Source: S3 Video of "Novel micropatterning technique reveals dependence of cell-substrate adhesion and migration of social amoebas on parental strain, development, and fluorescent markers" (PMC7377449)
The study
The authors coat microscope coverglass with a thin layer of polyethylene glycol (PEG) gel, uniformly or in stripes, and test how the social amoeba Dictyostelium discoideum behaves on it. PEG coatings are widely used to block cell adhesion. They compare two axenic laboratory strains, AX2 and AX4, in the vegetative (non-starved) or developed (starved and pulsed with cAMP) state, with and without fluorescent markers.

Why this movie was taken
It covers one strain and state, wild-type vegetative AX2 cells, plated on glass uniformly covered with PEG-gel (about 4 µm thick). The cells carry no fluorescent marker; the single panel is a greyscale transmitted-light view. The caption mentions no chemoattractant pipette, and none is visible in the two frames checked. The printed clock runs from 0 to about 10 min 40 s over 65 frames, so about 10 s apart. A scale bar is drawn at lower left, but its length is not stated for this movie.

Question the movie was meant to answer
How do vegetative AX2 cells behave on a uniform PEG-gel surface, in terms of attachment, shape and movement?

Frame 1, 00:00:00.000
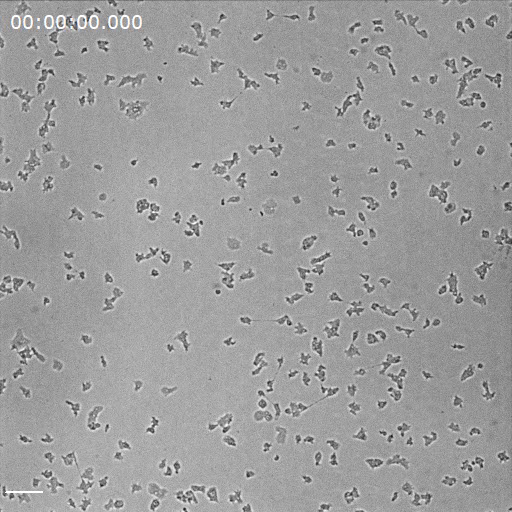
These are vegetative Dictyostelium amoebae, single cells that crawl by polymerising actin into pseudopods at the front while myosin II contracts the cortex and pulls in the rear. They have no integrins of the animal type; from other work, they hold surfaces through membrane proteins such as SadA and SibA, aided by non-specific van der Waals attraction of surface glycoproteins, which lets them crawl on many materials (PMC4172474). PEG gel tests that versatility: its hydrated chains keep proteins and most animal cells from sticking. Without a grip, amoebae should round up, drift or extend pseudopods without travelling.

At the start, most cells appear to be gripping the gel. They are angular or lobed, with several short projections pointing different ways, as expected of unpolarised growing cells, and only a minority are round. A few broad, pale cells look especially flattened, and some large ones may be multinucleate, which is common in axenic cultures. Several pairs are joined by long, straight threads. These could be bridges left by division or membrane tethers drawn out between touching cells; growing cells divide only every several hours, so this many bridges at one moment would be surprising. A taut thread implies that both ends are anchored, further hinting at adhesion. One frame cannot establish migration; that needs cell bodies to change position independently of one another.

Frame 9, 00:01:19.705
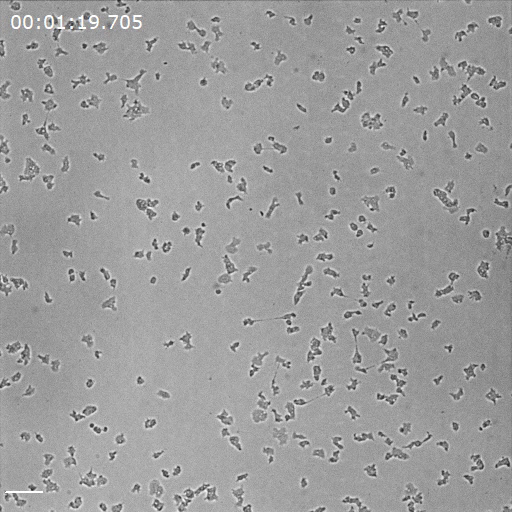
The AX2 cells are crawling on the PEG gel, not just extending pseudopods in place. Neighbours shift in different directions, by anything from almost nothing to a body length or more and typically by about 0.4 cell diameters in 80 s, while small specks among them stay put, which argues against flow or stage drift. So the cells get traction, though this does not show through which adhesion molecules. Outlines are remodelled within tens of seconds, with lobes appearing and vanishing on several sides. Actin pseudopods are probably competing without a stable front, and no common direction suggests a shared cue.

The broad, pale cells are also motile: one disc becomes a narrow, elongated body, and others turn lobed, consistent with reversible flattening.

One pair draws its thread out longer as one body moves away and the other stays nearly in place, so crawling does the pulling. A thread between another pair becomes visible during the interval, while some earlier threads are gone. Such turnover within 80 s fits contact tethers at least as well as division bridges.

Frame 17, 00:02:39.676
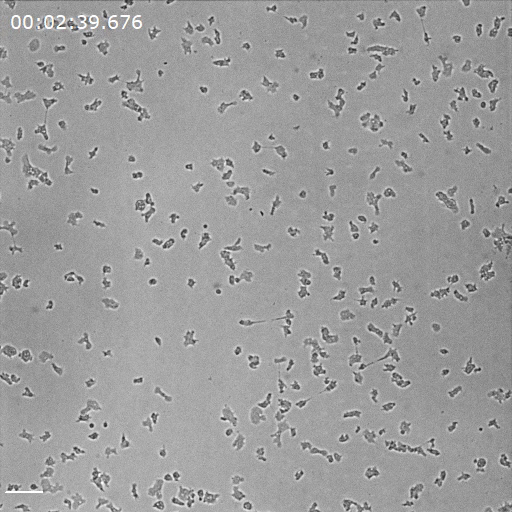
The AX2 cells keep crawling without settling into a direction, so their traction is sustained. Single cells have moved different ways, yet displacement is uneven: some large or clustered cells remodel their edges while hardly shifting, probably because opposing pseudopods cancel out.

Retraction is part of the cycle too. A teardrop-shaped cell draws in its narrow tail within about 10 s, and a broad, star-shaped cell narrows into a lobed band within about 30 s without leaving its place. Myosin II contraction coupled to release of the gel could explain both, although myosin is not seen here.

Several threads persist and straighten, one lengthening as its two cells separate. At the left edge, two neighbours seem to touch, then part with a short thread between them, favouring a contact tether there. Another cell touches one of a tethered pair and leaves without a visible thread, so contact does not always make one.

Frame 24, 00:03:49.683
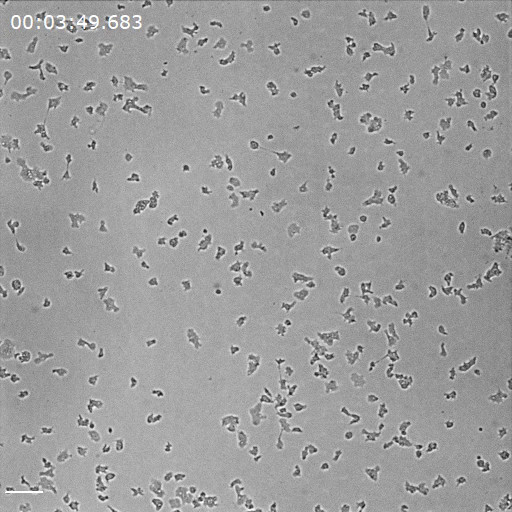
The AX2 cells keep a reversible hold on the gel, still crawling without a common direction, and spreading is now seen directly. In the crowded lower-right area, a compact cell flattens into a pale disc within about 20 s without leaving its place, then its edge becomes lobed. Actin-driven protrusion all round the margin, then pseudopods at selected points, would explain this; flattening suggests adhesive contact, although a transmitted-light view cannot show the contact area.

The threads behave like elastic tethers: two long ones are lost within 10–20 s, and one freed cell draws in its remaining tail and becomes compact. Left of centre, two separate cells reach toward each other, touch, are linked by a thin thread and part again within about 30 s, so here a tether arises by contact and not by division. Elsewhere a broad, pale cell draws out a new stalk ending in a rounded lobe, perhaps the start of traction-driven splitting of a large cell, though no separation is visible.

A faint, out-of-focus ring, probably a floating cell, sweeps past without attached cells following, so medium flow exists but does not explain their movement.

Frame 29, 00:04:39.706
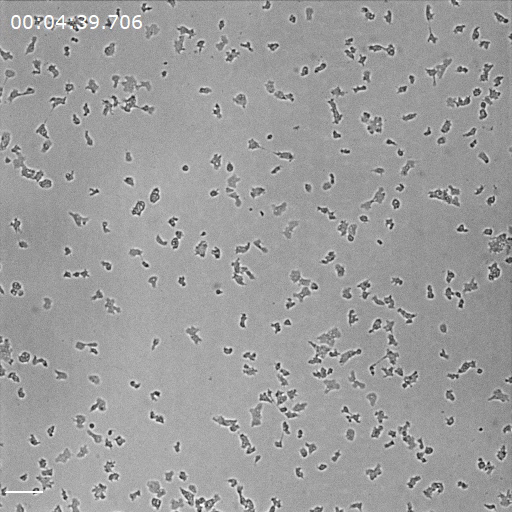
The AX2 cells keep crawling and reshaping without a common heading, and opposing traction on the gel draws bodies out lengthwise without always separating them. At the upper left, a cell that was a single body until about 2:10 has been pulled into two lobes on a thin stalk; over about 40 s one lobe shrinks and is drawn back, leaving one compact cell. The lobes therefore probably shared cytoplasm, and when one foothold gave way cortical tension could undo the incomplete split.

In the lower right, one broad, lobed body extends on opposite sides and becomes two within about 20 s. It was a knot of touching cells near 2:00, so neighbours parting are likelier there than a multinucleate cell splitting.

The stalked pale cell noted earlier becomes narrower as its stalk thins to a thread with a rounded lobe still attached, so splitting remains possible but incomplete.

Spreading reverses again: a flattened disc in the crowded area narrows into a lobed body, probably through cortical contraction and partial release of the gel.

Tethers take different courses. One linking two crowded cells shortens as they draw together, one at the left edge is lost, and another persists while its rounded end cell becomes angular, perhaps by re-spreading under tension.

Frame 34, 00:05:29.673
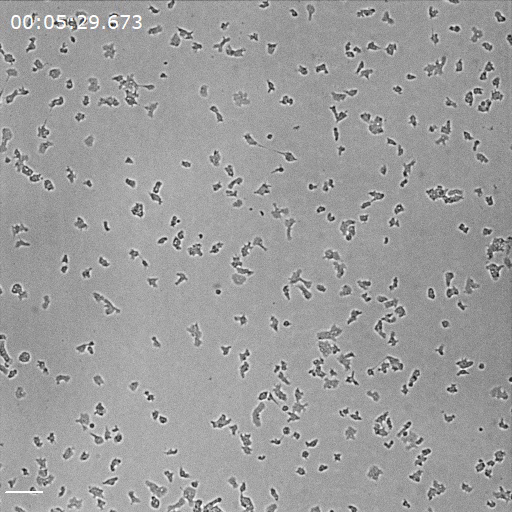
The AX2 cells keep cycling between spread and contracted states while crawling without a common heading, so their hold on the gel looks stable but adjustable. Above centre, a compact cell flattens into a pale, lobed star in about 20–30 s while staying in place. Lower down, a broad pale body narrows into a smooth, curved band over a similar time. Actin protrusion probably dominates in the first and cortical contraction in the second, so even neighbours under the same conditions are not synchronised.

Contacts remain temporary. Near the centre, one cell elongates and leaves a cluster on one side, then a compact cell parts from the other, with no visible threads. Weak or short-lived cell–cell adhesion would fit growing cells.

Other links last: the long tether above centre is drawn out by about 40%, mostly because the left-hand cell crawls away, and both attached cells become elongated along it, suggesting tension resisted by grip at each end. Several others also persist, so tether lifetime varies widely.

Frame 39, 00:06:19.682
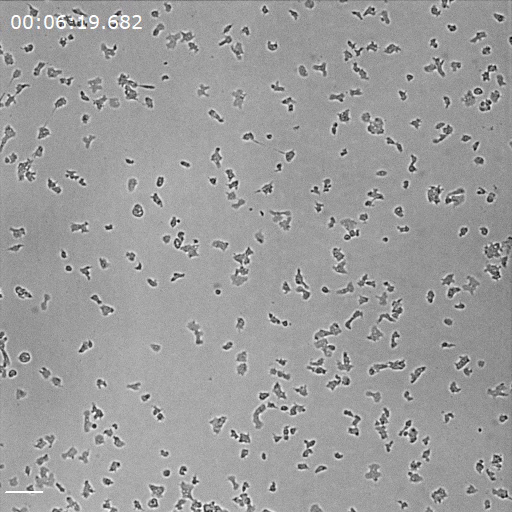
The AX2 cells keep remodelling and crawling with no shared direction, so the gel still supports adhesion after more than six minutes. In the crowded lower-right area, a narrow, curved cell flattens into a pale, lobed shape within about 20–30 s, while a lobed neighbour draws out into a dumbbell with little net travel. Protrusion at both ends, with cortical tension narrowing the middle, would explain the dumbbell.

Contacts form and dissolve side by side. One amoeba reaches a nearly stationary round cell and stays against it, and a clump at the right separates into two groups. On the left, a long, lobed body narrows to two masses with a thin link. Its two parts were separate cells that met only about a minute earlier, so this is neighbours moving apart and not a cell splitting.

The long tether above centre persists at its stretched length while its end cells become more compact, so tension no longer visibly elongates them. A tether at the upper right is lost.

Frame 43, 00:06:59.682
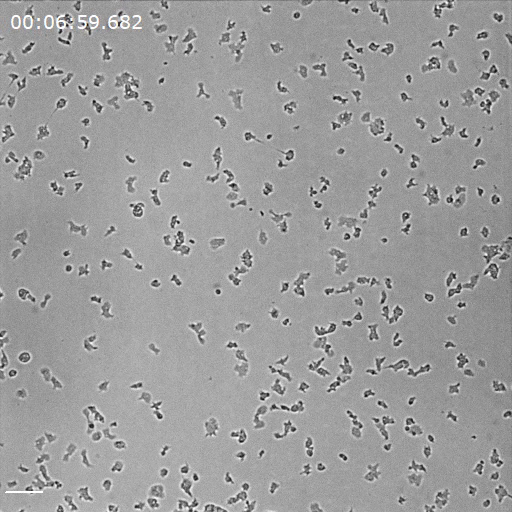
The AX2 cells' grip on the gel still seems strong enough to separate bodies crawling in opposite directions. In the crowded lower-right area, a dumbbell thins at its waist over about 20 s, then becomes two compact cells that stay near each other. It can be followed back as one body to a smooth-edged disc near 3:00, with no neighbour seen to join it, so a single cell probably divides here, by traction-driven splitting or by cytokinesis; without visible nuclei the two cannot be told apart. A longer body nearby also narrows, but it formed when a tethered pair and its neighbours bunched together about 90 s earlier, and a fine thread still spans the gap, so cells are parting there and a tether is being redrawn.

Reshaping without much travel continues: a broad, pale star contracts into a slim body over about 30 s, whereas a lobed cell below the centre opens into a rounded disc fringed with short projections, probably filopodia or small pseudopods.

The long tether above centre persists although its right-hand cell is now almost round, so a tether can last without obvious stretching of the cells it joins. Headings remain uncoordinated.

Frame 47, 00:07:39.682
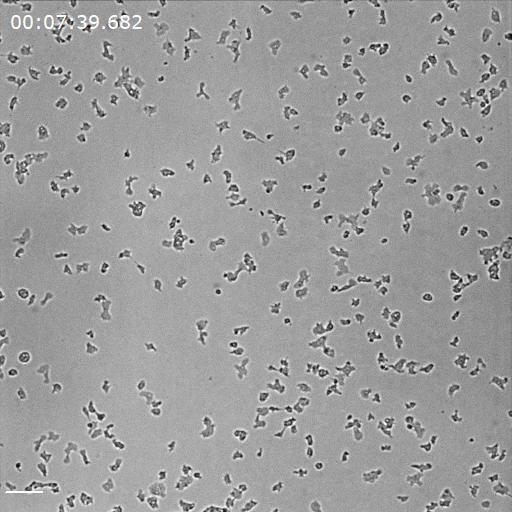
The AX2 cells are still gripping and reshaping on the gel, but some of their longest-lived links are now failing. The tether above centre breaks within about 20 s. Its left-hand cell keeps a tapered tail pointing at its former partner, while the right-hand cell changes from nearly round to angular. Both stay roughly in place, so adhesion probably holds them once the tension is gone. An upper-left thread is also lost, leaving two compact cells, while another left of centre persists.

In the crowded lower-right area, a thin link shortens over about 20 s as a small cell moves toward a lobed body, so a link can be drawn in as well as broken. Membrane or cortical recoil could help, though crawling would look similar.

The fringed disc below the centre narrows into a curved band, probably by cortical contraction. An elongated cell in the crowded area rounds up, and without visible nuclei mitosis cannot be distinguished from ordinary contraction. Headings remain uncoordinated.

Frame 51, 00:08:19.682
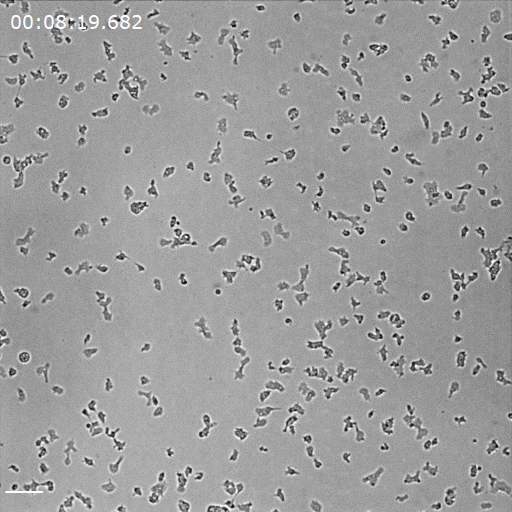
The AX2 cells are still adhering, reshaping and rearranging their contacts after more than eight minutes, without a common heading. In the crowded lower-right area, a row of touching cells separates into three groups, and a compact cell parts from the end of a slender body. Elsewhere there, neighbours line up end to end in a short column. This resembles a stream but is probably chance contact, as the cells are unstarved and the rest of the population does not join in.

Links last for different times. One lobed body in the crowded area loses its small partner yet keeps a pointed projection for about 30 s, and the left cell of the broken tether above centre has barely shortened its tail. Retraction can therefore lag behind release, perhaps because the tail still sticks to the gel. A thread at the upper left, already there before this interval, holds throughout.

Near the bottom, a round cell becomes angular and meets its neighbour without dividing, favouring ordinary contraction over mitosis for that cell.

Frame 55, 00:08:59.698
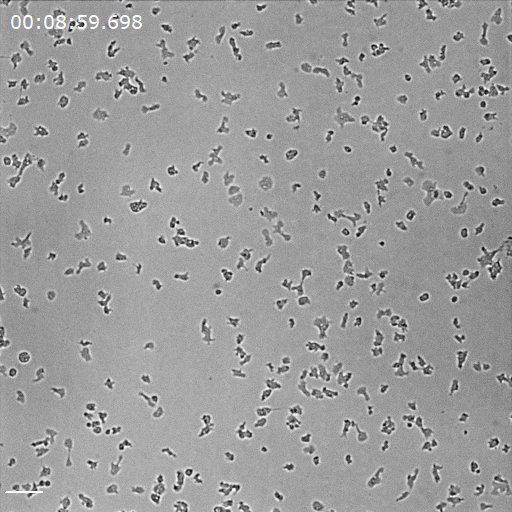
The AX2 cells still hold and reshape on the gel at nine minutes, with uncoordinated headings, and delayed tail retraction is now completed in some cells. Both former partners of the broken tether above centre lose their projections and become compact, the left-hand one more than a minute after the break. The lobed body in the crowded lower area, however, still keeps its pointed projection. Local differences in adhesion or cortical contraction could explain such unequal release.

Near the centre, two neighbouring lobed cells flatten into pale discs over about 40 s while staying in place, so these vegetative cells can still spread after long contact with PEG. Elsewhere, a pale body at right thins into a stalk, and one at lower left draws into a dumbbell, but neither divides.

The thread left of centre is lost, while one at upper left shortens as its cells draw together. Below the centre, a column of touching cells loosens as its end members separate, favouring chance contact over streaming there.

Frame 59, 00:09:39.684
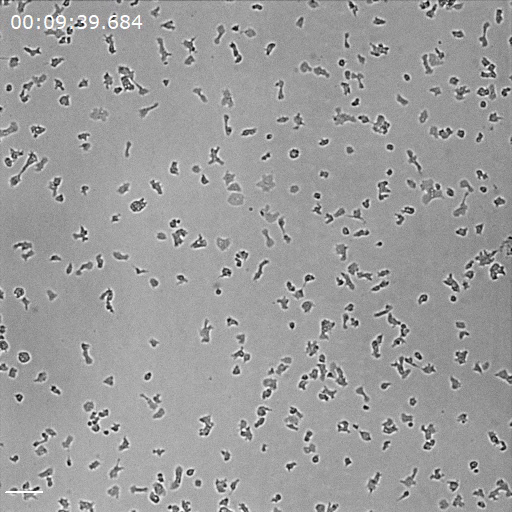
The AX2 cells still switch between protrusion and contraction, and their overlap shows best in a broad, lobed cell in the crowded lower-right area. It throws out wide arms over about 20 s, then gathers them into a compact block within the next 20 s without leaving its place. Actin growth probably dominates first, then cortical contraction with release of the outer contacts. A pale disc near the centre instead breaks into a lobed star while staying flat, so a uniform spread margin can resolve into separate pseudopods without losing its hold.

The lobed body lower down finally draws in most of its pointed projection, supporting slow release rather than permanent sticking. The lower-left dumbbell thins until only a fine thread spans its two masses, so a stalk drawn from a broad body can become a thread like those between other pairs.

The column below the centre breaks up further, and a new thread stretches between parting neighbours. Headings stay uncoordinated.

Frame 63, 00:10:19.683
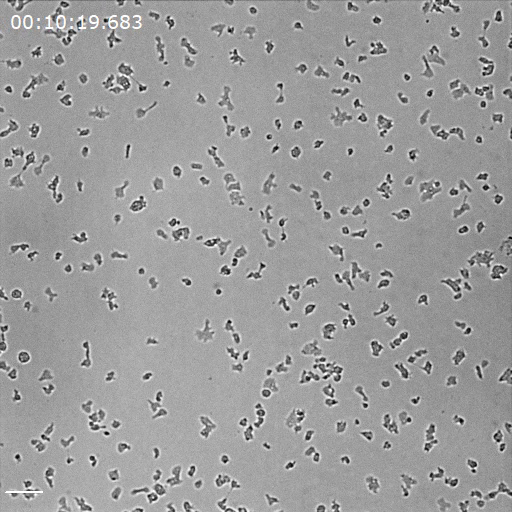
The AX2 cells still hold the gel and remodel without a shared heading past ten minutes, with neighbours in opposite phases. A pale star near the centre narrows into a slim body within about 30 s, whereas a lobed cell lower down spreads into a broad, pale star over the full interval while staying in place. Cortical contraction probably dominates in the first and actin-driven protrusion in the second, both locally controlled.

Links continue to diverge. The lower-left dumbbell's two masses stay in place, joined by a thread so fine that by 10:20 it is barely detectable. Near the upper-left edge, another dumbbell's thick stalk thins to a fine link but holds. At the right, a stalk drawn out between a pale body and its neighbour lets go at the neighbour's end. The newly formed thread below the centre shortens as its cells draw closer instead of stretching or breaking.

In the crowded lower area, separate groups gather into a tight clump, while a lobed body beneath them resolves into two masses. Such local regrouping fits transient contact, with no wider aggregation visible.

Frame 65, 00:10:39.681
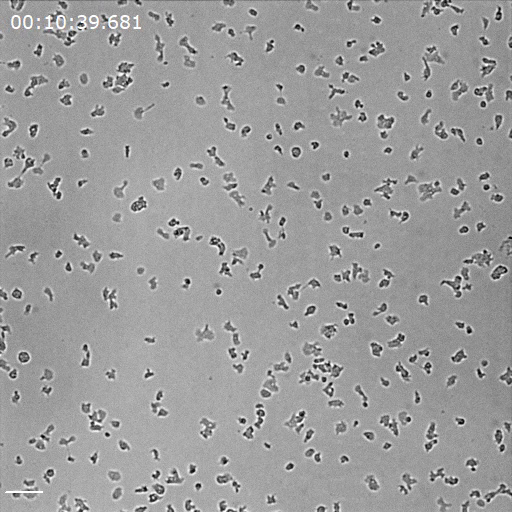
The AX2 cells end the movie still attached, protruding and contracting without a common heading. In the upper right, a slender cell branches into three arms within about 20 s. On the upper left, a spiky cell gathers into a compact lobed body, and a pale star below centre blunts its arms while keeping its place, probably by cortical contraction.

Links still have opposite fates. The tethered cell beside the upper-left cluster is drawn in and joins it within about 20 s, and the stalk just freed at the right is retracted as quickly, whereas a dumbbell in the upper middle thins to a thread as its lower mass becomes paler and rounder. A compact body right of centre draws into two masses; it formed when two separate cells met about a minute earlier, so they are parting again. The fine thread between the lower-left pair is visible again, so their link has not broken.

For nearly 11 minutes, then, PEG gel has not prevented these vegetative cells from adhering, spreading and crawling. Adhesion strength and the molecules responsible remain unmeasured here, and the movie has no bare-glass comparison.

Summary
Vegetative AX2 amoebae probably crawl by combining actin-driven protrusion, a reversible grip on the gel and myosin-driven contraction, though none of these molecules is labelled here. Most cells are already lobed or angular at 0:00. By 1:20, neighbours have moved independently while fixed specks stay put, showing active movement rather than flow or stage drift.

Through to 10:40, cells crawl without a shared heading, and many remodel with little net travel, probably because pseudopods compete. Isolated cells typically shift about 0.4 cell diameters in 80 s. Spreading and contraction repeat over tens of seconds: a compact cell flattens near 3:00, a star contracts by 7:00 and two neighbours flatten near 9:00. A drifting, out-of-focus cell crosses between about 3:20 and 4:00 without carrying attached cells along.

Threads between cells form, stretch, shorten and break. The long one above centre lasts about six minutes, is drawn out by about 40% near 5:00 and breaks near 7:30, but its left cell keeps a tail for over a minute. Some bodies separate into two. Several of these were touching cells, but one that parts near 6:50 can be followed back as a single cell to 3:00, and another drawn-out cell collapses back into one near 4:20. Clusters form and disperse without wider aggregation.

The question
Vegetative AX2 cells attach to uniform PEG gel, spread, change shape continually and crawl without a common direction. Most are lobed, elongated or flattened, while a minority are round. One round cell near the left edge barely changes between about 5:10 and 10:40.

The movie clearly answers whether cells can attach and move. The 0:00 and 1:20 frames show shape and independent displacement, 3:00 and 9:00 show spreading, and 10:40 shows that attachment lasts. In the study's companion movies on the same gel, vegetative AX4 cells are rounder and shift only about a third as far (assuming equal magnification), and developed AX4 cells clump and share a common drift, which is what a poor grip looks like. How well AX2 cells hold is answered only partly: contact area and adhesion strength are unmeasured, and there is no bare-glass comparison or view of how cells first attached.

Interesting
1. Threads have widely varying lifetimes, from about 20 s to six minutes, and tails can outlast a break by over a minute. At least two origins are seen: two separate cells touch and draw out a thread near 2:50, and a stalk pulled from a broad body thins to a thread after 8:30. Residual adhesion may slow retraction; the delay is clear, its cause uncertain. Membrane and actin markers and laser cutting would test this.

2. Traction on PEG may split large cells. The single cell that parts near 6:50 supports splitting with moderate confidence, but cytokinesis would look similar. In other work, traction-mediated cytofission of multinucleate Dictyostelium occurs independently of the cell cycle and without myosin II (PMC5735089). Nuclear and membrane labels would distinguish these, and myosin II-null cells would test whether splitting on PEG also proceeds without contractility.

3. Neighbours spread and contract out of phase, often in place. This suggests locally controlled actin and cortical activity, perhaps the excitable Ras and F-actin network described in other Dictyostelium work (PMC7465517). The lack of synchrony is well supported, the mechanism is a guess. Imaging LimE and myosin II with interference reflection microscopy, on PEG and glass, would relate cortical activity to contact area.

